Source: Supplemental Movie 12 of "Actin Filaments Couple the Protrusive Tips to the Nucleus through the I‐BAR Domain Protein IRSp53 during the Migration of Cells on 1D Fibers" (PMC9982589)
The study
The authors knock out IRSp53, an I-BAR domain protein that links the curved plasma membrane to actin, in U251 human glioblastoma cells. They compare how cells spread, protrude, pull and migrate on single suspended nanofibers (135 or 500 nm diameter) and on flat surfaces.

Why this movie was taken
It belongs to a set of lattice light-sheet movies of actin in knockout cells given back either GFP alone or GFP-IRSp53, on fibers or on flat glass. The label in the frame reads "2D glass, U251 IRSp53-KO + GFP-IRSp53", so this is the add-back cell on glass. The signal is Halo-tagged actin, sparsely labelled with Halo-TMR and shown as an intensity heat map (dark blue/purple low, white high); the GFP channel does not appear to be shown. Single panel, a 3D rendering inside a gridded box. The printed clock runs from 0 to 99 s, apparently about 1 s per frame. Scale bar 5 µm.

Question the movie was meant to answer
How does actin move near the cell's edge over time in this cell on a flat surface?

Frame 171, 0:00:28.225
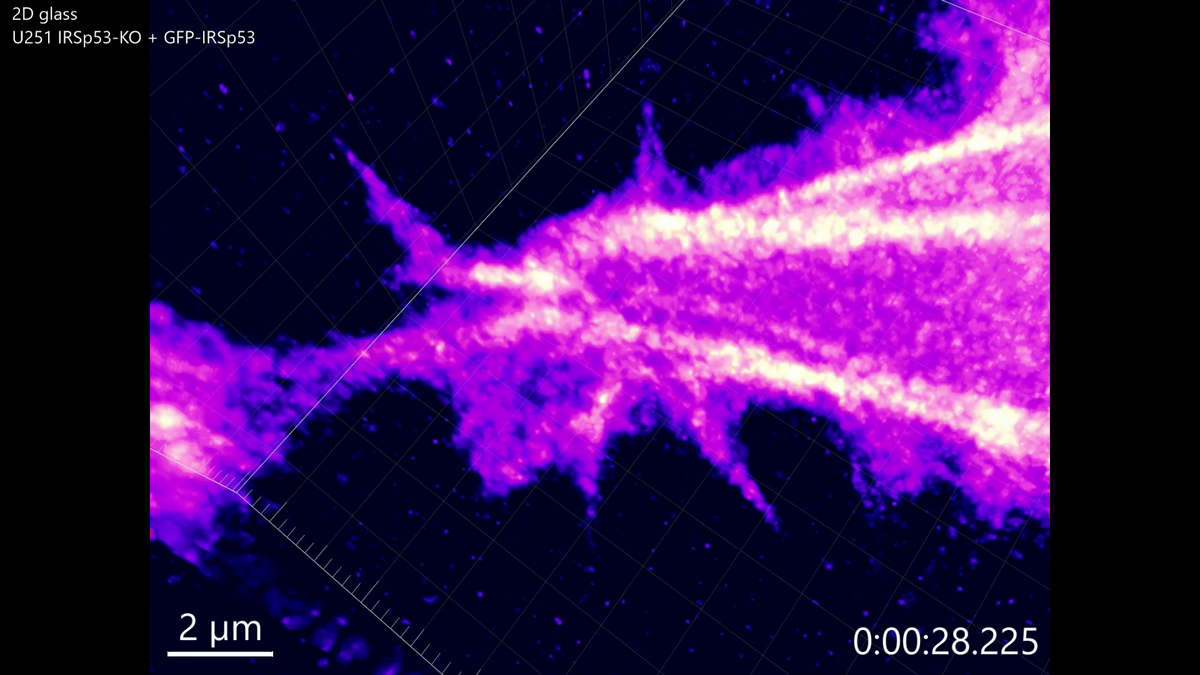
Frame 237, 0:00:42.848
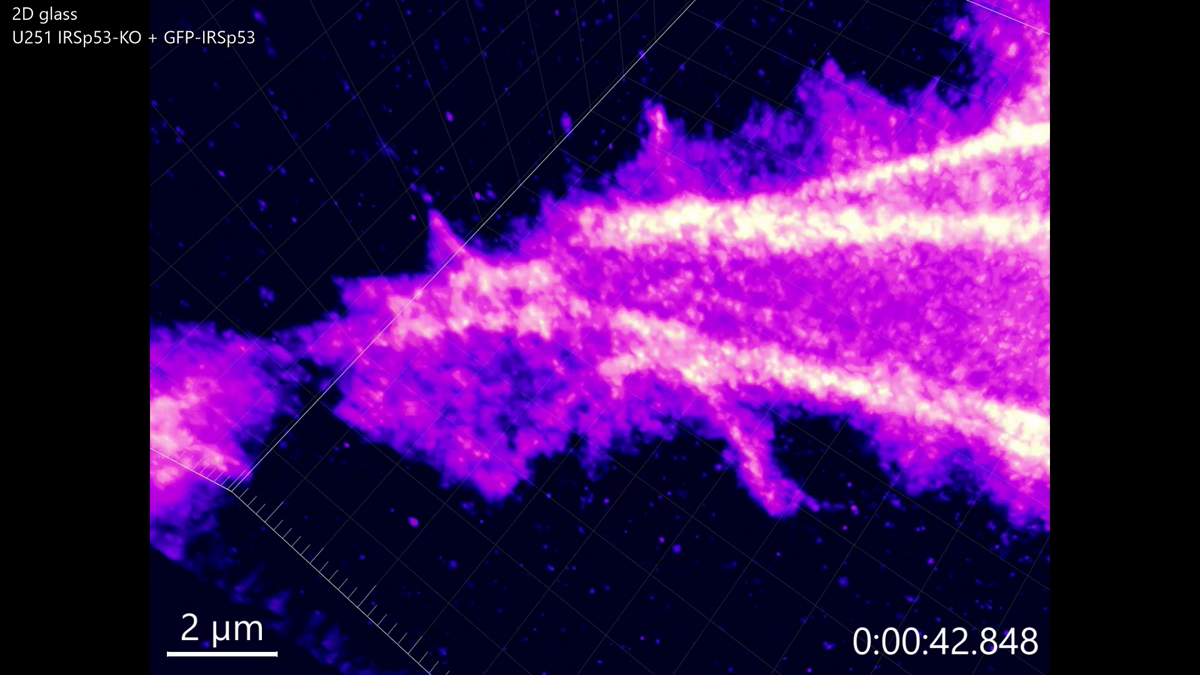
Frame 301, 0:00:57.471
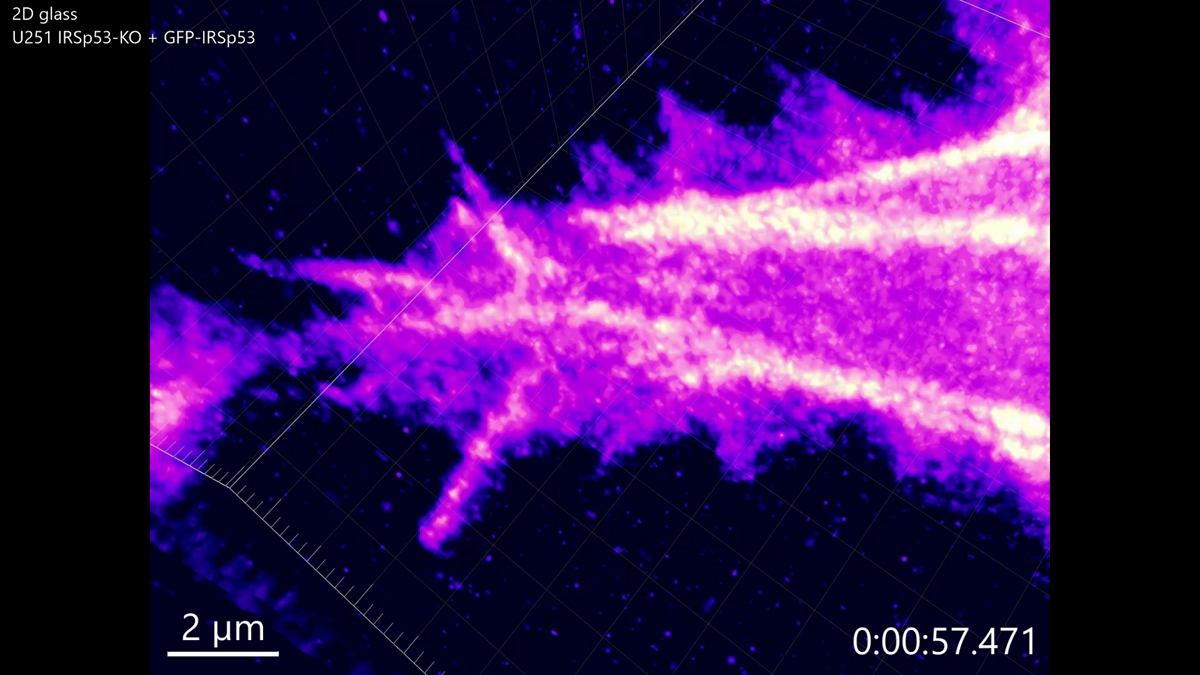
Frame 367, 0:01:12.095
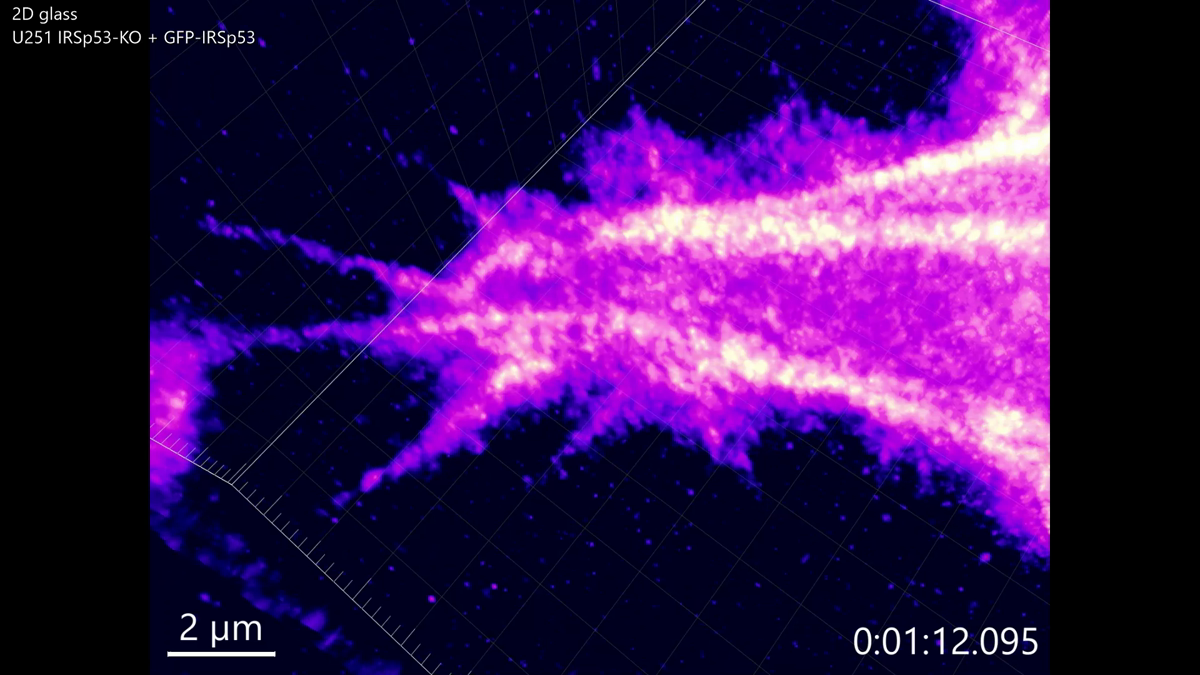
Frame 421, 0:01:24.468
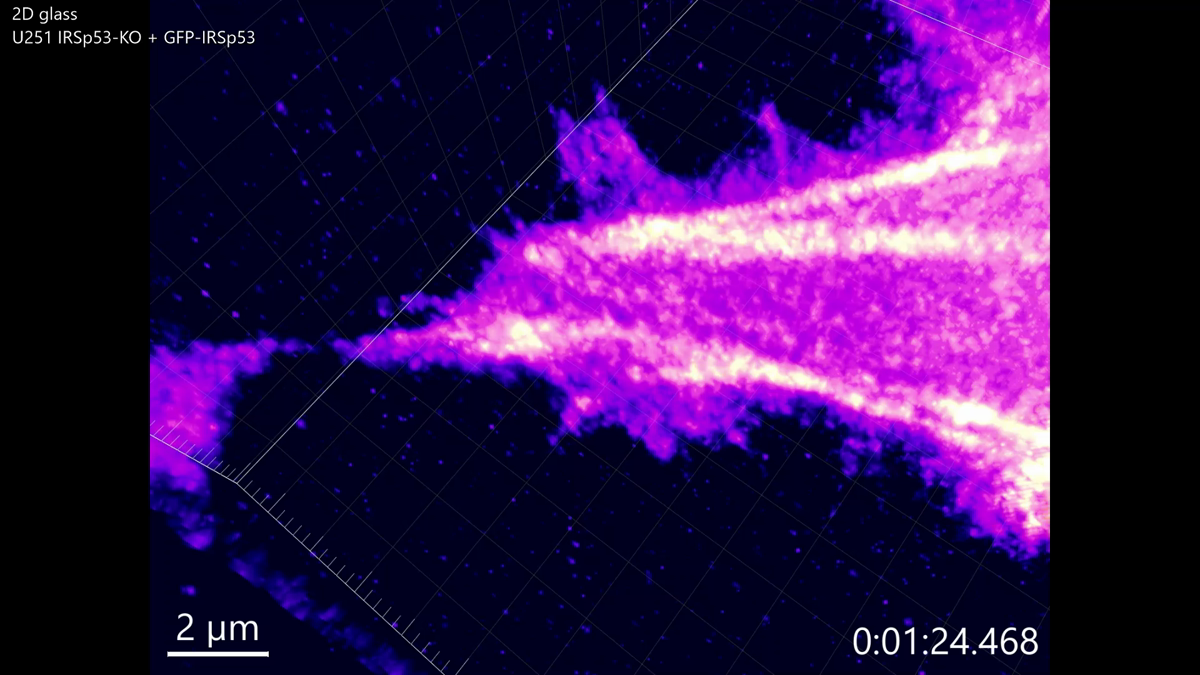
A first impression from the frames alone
The finger loses actin and regrows along the same line, with a faint beaded remnant marking the track. Seen: as the finger shortens (30-44 s), a faint broken line of puncta persists beyond its tip on the finger's own axis (frames 199, 227, 237, 241). The bright finger then lengthens again on nearly that axis (frames 256-284). The dotted remnant returns as it shortens (frames 326, 383). Known: retraction can leave thin membrane fibers on the substrate, and filaments can re-enter them. Inference: some 'protrusion' here may be actin refilling a persistent membrane tube, giving the edge a short memory of where it last protruded. IRSp53, which binds curved membrane, is a plausible but unseen stabilizer of such a tube. The notes record shortening and regrowth but not the remnant.

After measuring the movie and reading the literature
A shrinking cell finger keeps a faint tip
In one finger of one cell, a faint dotted actin line stayed beyond the bright tip as the finger shortened, but the line swung sideways with the finger and did not mark a fixed track on the glass.

What cannot be tested here comes first. No membrane or GFP-IRSp53 signal is shown and raw volumes are not available, so a membrane tube, refilling with actin and any role of IRSp53 stay open. All measures concern one finger of one cell.

The finger is a filopodium on the arm of a glioma cell with IRSp53 added back. Its bright part shortens by about 3.4 µm, lengthens by about 1.2 µm and shortens again, in the same order at three brightness thresholds.

The dotted line beyond its tip is real. Along a direction taken from neighbouring volumes it is about twelve times brighter than rotated directions, in 31 of 31 volumes; in 77% it exceeds the 95th percentile of a matched background search, and in none of the volumes taken while the finger is long. It is partly a matter of definition: with a lower threshold for the finger's outline the share above background falls to 17 of 31. Some of the 'remnant' is then simply the dim end of the finger.

The fixed track is not there. The line moves about 2.2 µm sideways and returns, and eight or more volumes away the old position has lost most of its signal. The regrown tip lies 1.3-1.4 µm off the axis of the first shortening. It lies within 0.3 µm of the axis just before, but any straight lengthening would do that. Drift of box or arm is much too small.

The simplest reading is one continuous, mobile filopodium with a thin outer end. Labelling is sparse by design, so a thin bundle looks beaded. By eye all three long fingers looked at have dotted thin ends, one of them while long and extending. The lower finger thins into beads and then goes with no tail left, so a tail followed by relengthening is one finger of three. A tapering bundle that only dims or tilts cannot be ruled out.

The paper uses these movies for flow speed; its text, Figures 6 and 8 and the supplement do not mention the event. The biology is known: with the IRSp53 I-BAR domain, actin withdraws from filopodial segments and can re-populate them, actin cycles in pulled nanotubes, and filopodia sweep sideways. What is left is one modest new example. Five other movies could not test the cycle.

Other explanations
1. The bundle tapers, dims or tilts, and nothing is emptied (30%). For: threshold dependence, dotted ends also on a long extending finger, swing at the same time. Against: the shorten-lengthen-shorten order holds at three thresholds; the faint line is not seen beyond the tip while the finger is long. It cannot be separated from the best explanation without raw data.
2. Retraction fiber stuck to the glass as a fixed track (5%). For: dotted, appears on shortening. Against: about 2.2 µm sideways movement and loss of signal at the old position. A fiber held only at its far end and pivoting is not excluded.
3. Chance alignment of specks or grid lines (2%). Against: matched null and 31/31.
4. A new finger beside the old one (3%). For: the swing is fastest when the bright part is shortest (frames 230-260). Against: followed volume by volume.

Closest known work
PMC2682576 (Yang 2009, passages read), the nearest: with the IRSp53 I-BAR domain and actin labelled in B16F1 cells, actin-free filopodial segments usually form by withdrawal of actin, stay or retract, and can be re-populated. Same: shortening of actin within a longer filopodium, then refilling. Differs: isolated domain overexpressed, membrane marked, filopodia mostly stationary; here full-length add-back in glioma, no membrane marker, some actin remains, the finger swings.
PMC13578904 (passages read): actin growth and retraction cycles in nanotubes pulled from axons; hardly any signal beyond the retraction front. Differs: pulled tube.
PMC8960877 (passages read): filopodia sweep and rotate in many cell types. Covers the swing, not the faint tip.
PMC9068697 (passages read): searching filopodia of neurons bend at a cofilin-to-fascin transition.
PMC6385187 (abstract only): full-length IRSp53 makes extending and retracting filopodia.
LEFT AS NEW: only one example, in a glioma cell with full-length IRSp53, of a faint actin end swinging with its finger.

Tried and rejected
The first tip finder jumped to another finger; narrowed. A corridor from 10 px could include the tip's halo; moved to 18 px. The lag test in a check favours lag 0 because the angle was chosen on the same volume; redone with neighbour angles and a matched null. Automatic scoring of the lower and left fingers was unusable: the search often took the finger's own shaft, the neighbouring cell or another edge as its target; these fingers are judged by eye only. Threshold 400 lost the tip in several volumes. Drift: box corner under 3 px over frames 185-380, arm about 10-13 px, against about 120 px of swing; both registrations may be partly held by static grid. Searches for reuse of retraction fibers gave nothing closer.

